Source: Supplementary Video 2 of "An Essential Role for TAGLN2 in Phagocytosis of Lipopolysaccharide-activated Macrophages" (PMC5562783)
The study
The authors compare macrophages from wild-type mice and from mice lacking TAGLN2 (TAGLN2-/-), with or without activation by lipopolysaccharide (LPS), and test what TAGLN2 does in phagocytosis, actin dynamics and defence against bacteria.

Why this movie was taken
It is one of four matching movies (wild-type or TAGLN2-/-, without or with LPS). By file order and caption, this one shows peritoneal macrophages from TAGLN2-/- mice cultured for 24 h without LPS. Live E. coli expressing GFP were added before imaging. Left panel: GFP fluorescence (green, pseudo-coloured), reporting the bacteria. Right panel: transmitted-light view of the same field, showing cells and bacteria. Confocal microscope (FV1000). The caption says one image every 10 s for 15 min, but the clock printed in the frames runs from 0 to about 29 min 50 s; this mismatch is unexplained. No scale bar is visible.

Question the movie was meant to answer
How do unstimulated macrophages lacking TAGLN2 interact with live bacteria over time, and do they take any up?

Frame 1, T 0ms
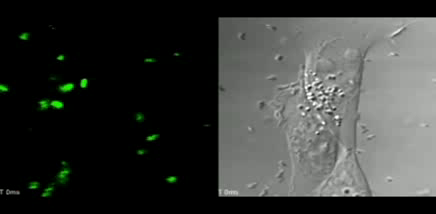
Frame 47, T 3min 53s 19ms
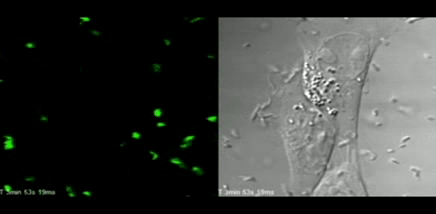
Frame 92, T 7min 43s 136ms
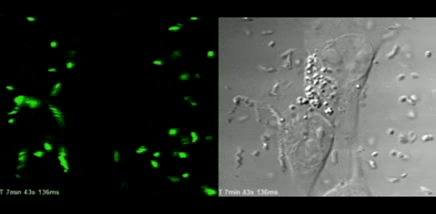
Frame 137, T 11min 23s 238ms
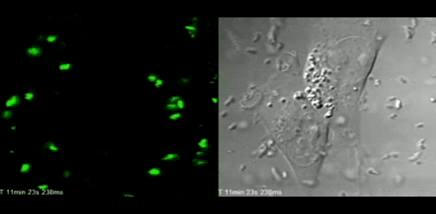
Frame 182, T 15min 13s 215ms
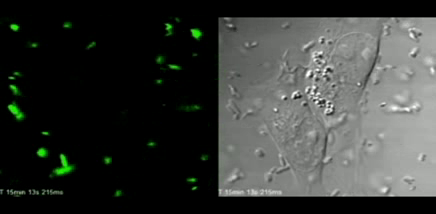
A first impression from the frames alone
Macrophages are met by bacteria repeatedly but retain few, so the shortfall appears at binding, before engulfment. Seen: GFP-positive rods touch cell margins again and again, and most are redistributed within 10 s. The longest clear single contacts last from tens of seconds to just over two minutes, then end without GFP moving into a cell. My earlier measurement gave about 9% of GFP-positive area still positive after 50 s here, against 51% in the matching wild-type movie and 44% in LPS-treated TAGLN2-/- cells. Inference: the weak step is firm adhesion rather than cup closure, and LPS may largely restore it without TAGLN2. Bacterial motility, focus and clump size also affect this measure, and each condition is one field. Resting macrophages reportedly make little TAGLN2, so the genotype need not be the cause.

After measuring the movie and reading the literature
Bacteria touch these macrophages but rarely stay
In one movie, three macrophages lacking TAGLN2 are reached by many bacteria but hold almost none for a minute; one of three cells in the normal control movie also held none that long beside a cell that held many, so the movies cannot show that the missing protein is the cause.

Where do unstimulated TAGLN2-deficient macrophages fail with live E. coli: in meeting, holding or engulfing them? The decisive tests are missing: staining that separates outside from inside bacteria, re-expression, and more than one field per condition. The arrival test also shows no difference from wild type at 10, 20 or 30 s. What follows concerns three knockout cells in one field.

What is seen. Blended frames were removed first. Bacteria reach the cells freely, with edge arrivals not fewer per area than in wild type. They do not stay. Around the cells 15% of GFP area is still positive after 50 s, against 67% in wild type, 62% in LPS-treated knockout and 87% in LPS-treated wild type. Of 398 new arrivals none stayed 60 s, no better than bare glass (2 of 1354); in wild type 10 of 422 did (P = 0.002). The first reader's 51% and 44% are reproduced; 9% fits only the early part, the whole movie giving 21%. Late clumps stay longer, one for over five minutes.

What weakens it. Bare-glass retention is nearly equal over whole movies but lower here in the first ten minutes, which the first reader named as a refuting sign. The wild-type gap is inflated by one cell already loaded at the start.

Cause. Low retention occurs in 3 of 3 knockout cells and 1 of 3 wild-type cells. That wild-type cell keeps 17% after 50 s and holds 0 of 110 arrivals for 60 s; its neighbour keeps 74% and holds 8 of 211 (P = 0.055). Genotype cannot explain that contrast. But in the first 15 minutes the poor wild-type cell still did better than the two main knockout cells (18% vs 5%), so a genotype effect is not excluded. I favour cell state as the main source, as inference; ruffling was judged only by eye.

LPS. The LPS-treated knockout field holds more (9 of 519 at 60 s, P = 0.006), but the paper's flow signal for knockout cells hardly rises with LPS (Fig. 2d), so restoration is disfavoured.

The paper reports reduced uptake, shows few bacteria on knockout cells by SEM, and speculates that TAGLN2 aids contact and binding. I found no dwell measurement. Brief contacts, and uptake that depends on their duration, are known for Salmonella.

Verdict: retention is low in these three cells, probably before attachment; engulfment and cause are untested; modest interest.

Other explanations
1. TAGLN2 loss weakens holding (0.25 as main cause). For: 3 of 3 KO cells low, 1 of 3 WT cells low; early retention in KO below even the poor WT cell; Fig. 2d resting GFP about 410 vs 640 by eye; Fig. 2e, one WT cell with a cluster in a ruffle, KO cells with single rods, LPS-stimulated per text. Against: one field per condition; resting WT shows no visible TAGLN2 on the Fig. 2a blot, though the authors invoke a trace.
2. Focal height (0.2, contributor). For: GFP density >8 px inside outlines 0.005 vs 0.039 WT. Against: median DIC, not confocal, also shows no fixed rods on these cells, by eye; two WT cells differ in one section.
3. Motility or flow (0.2, contributor). For: early bare retention lower here even without stuck pixels (0.051 vs 0.065-0.099). Against: whole-movie bare retention nearly equal.
4. Standing pool (seen, inflates size). WT cell zone is already loaded in the first three points (0.062 vs 0.014), nearly all on one cell (lower, 0.128).
5. LPS restores holding without TAGLN2 (0.2). For: KO+LPS vs KO >=60 s 9/519 vs 0/398, P = 0.006, and KO+LPS not different from WT -LPS (P = 0.50). Against: flow KO signal about 410 to 460 with LPS, by eye; one field.
6. Blended frames: excluded.

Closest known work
PMC5562783 (source; opened in part): same movies; reduced uptake, low SEM capture and speculation about binding. Nearest for the biology.
PMC4275903 (opened, passages): nearest for the measurement. Salmonella and macrophages live; most contacts last under 10 s (non-motile about 98%), and uptake depends on contact frequency and duration. Differs: varies the bacterium, not the macrophage.
Left as new: only residence counts for three TAGLN2-/- cells against matching movies.
PMC2703801 (opened, passages): separates bound from internalised S. aureus by external labelling, the assay missing here.
PMC8060441 (opened, passages): review citing the source paper; no binding-step test in the passages read.
PMC9589029 (opened, passages): live fungal uptake by elicited peritoneal macrophages; different target.
PMC7948798 (search abstract only): CR and FcgR phagocytosis; not compared.

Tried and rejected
Blended frames as cause: removed, result stands. GFP threshold 60-200 (whole field) and outline shifts: order of conditions unchanged. Fewer encounters: rejected. Arrival dwell at 10-30 s as evidence for a KO deficit: no significant difference, so not used. Mean DIC texture and activity as a ruffling score: did not separate fields, so 'smooth' and 'ruffled' are by-eye labels and ruffling as the cause is untested. The arrival test misses bacteria that join an existing cluster. 9% as a whole-movie value: not reproduced (0.208). My earlier statement that the poor WT cell behaves like the KO cells throughout: withdrawn, since early retention differs (0.181 vs 0.052).

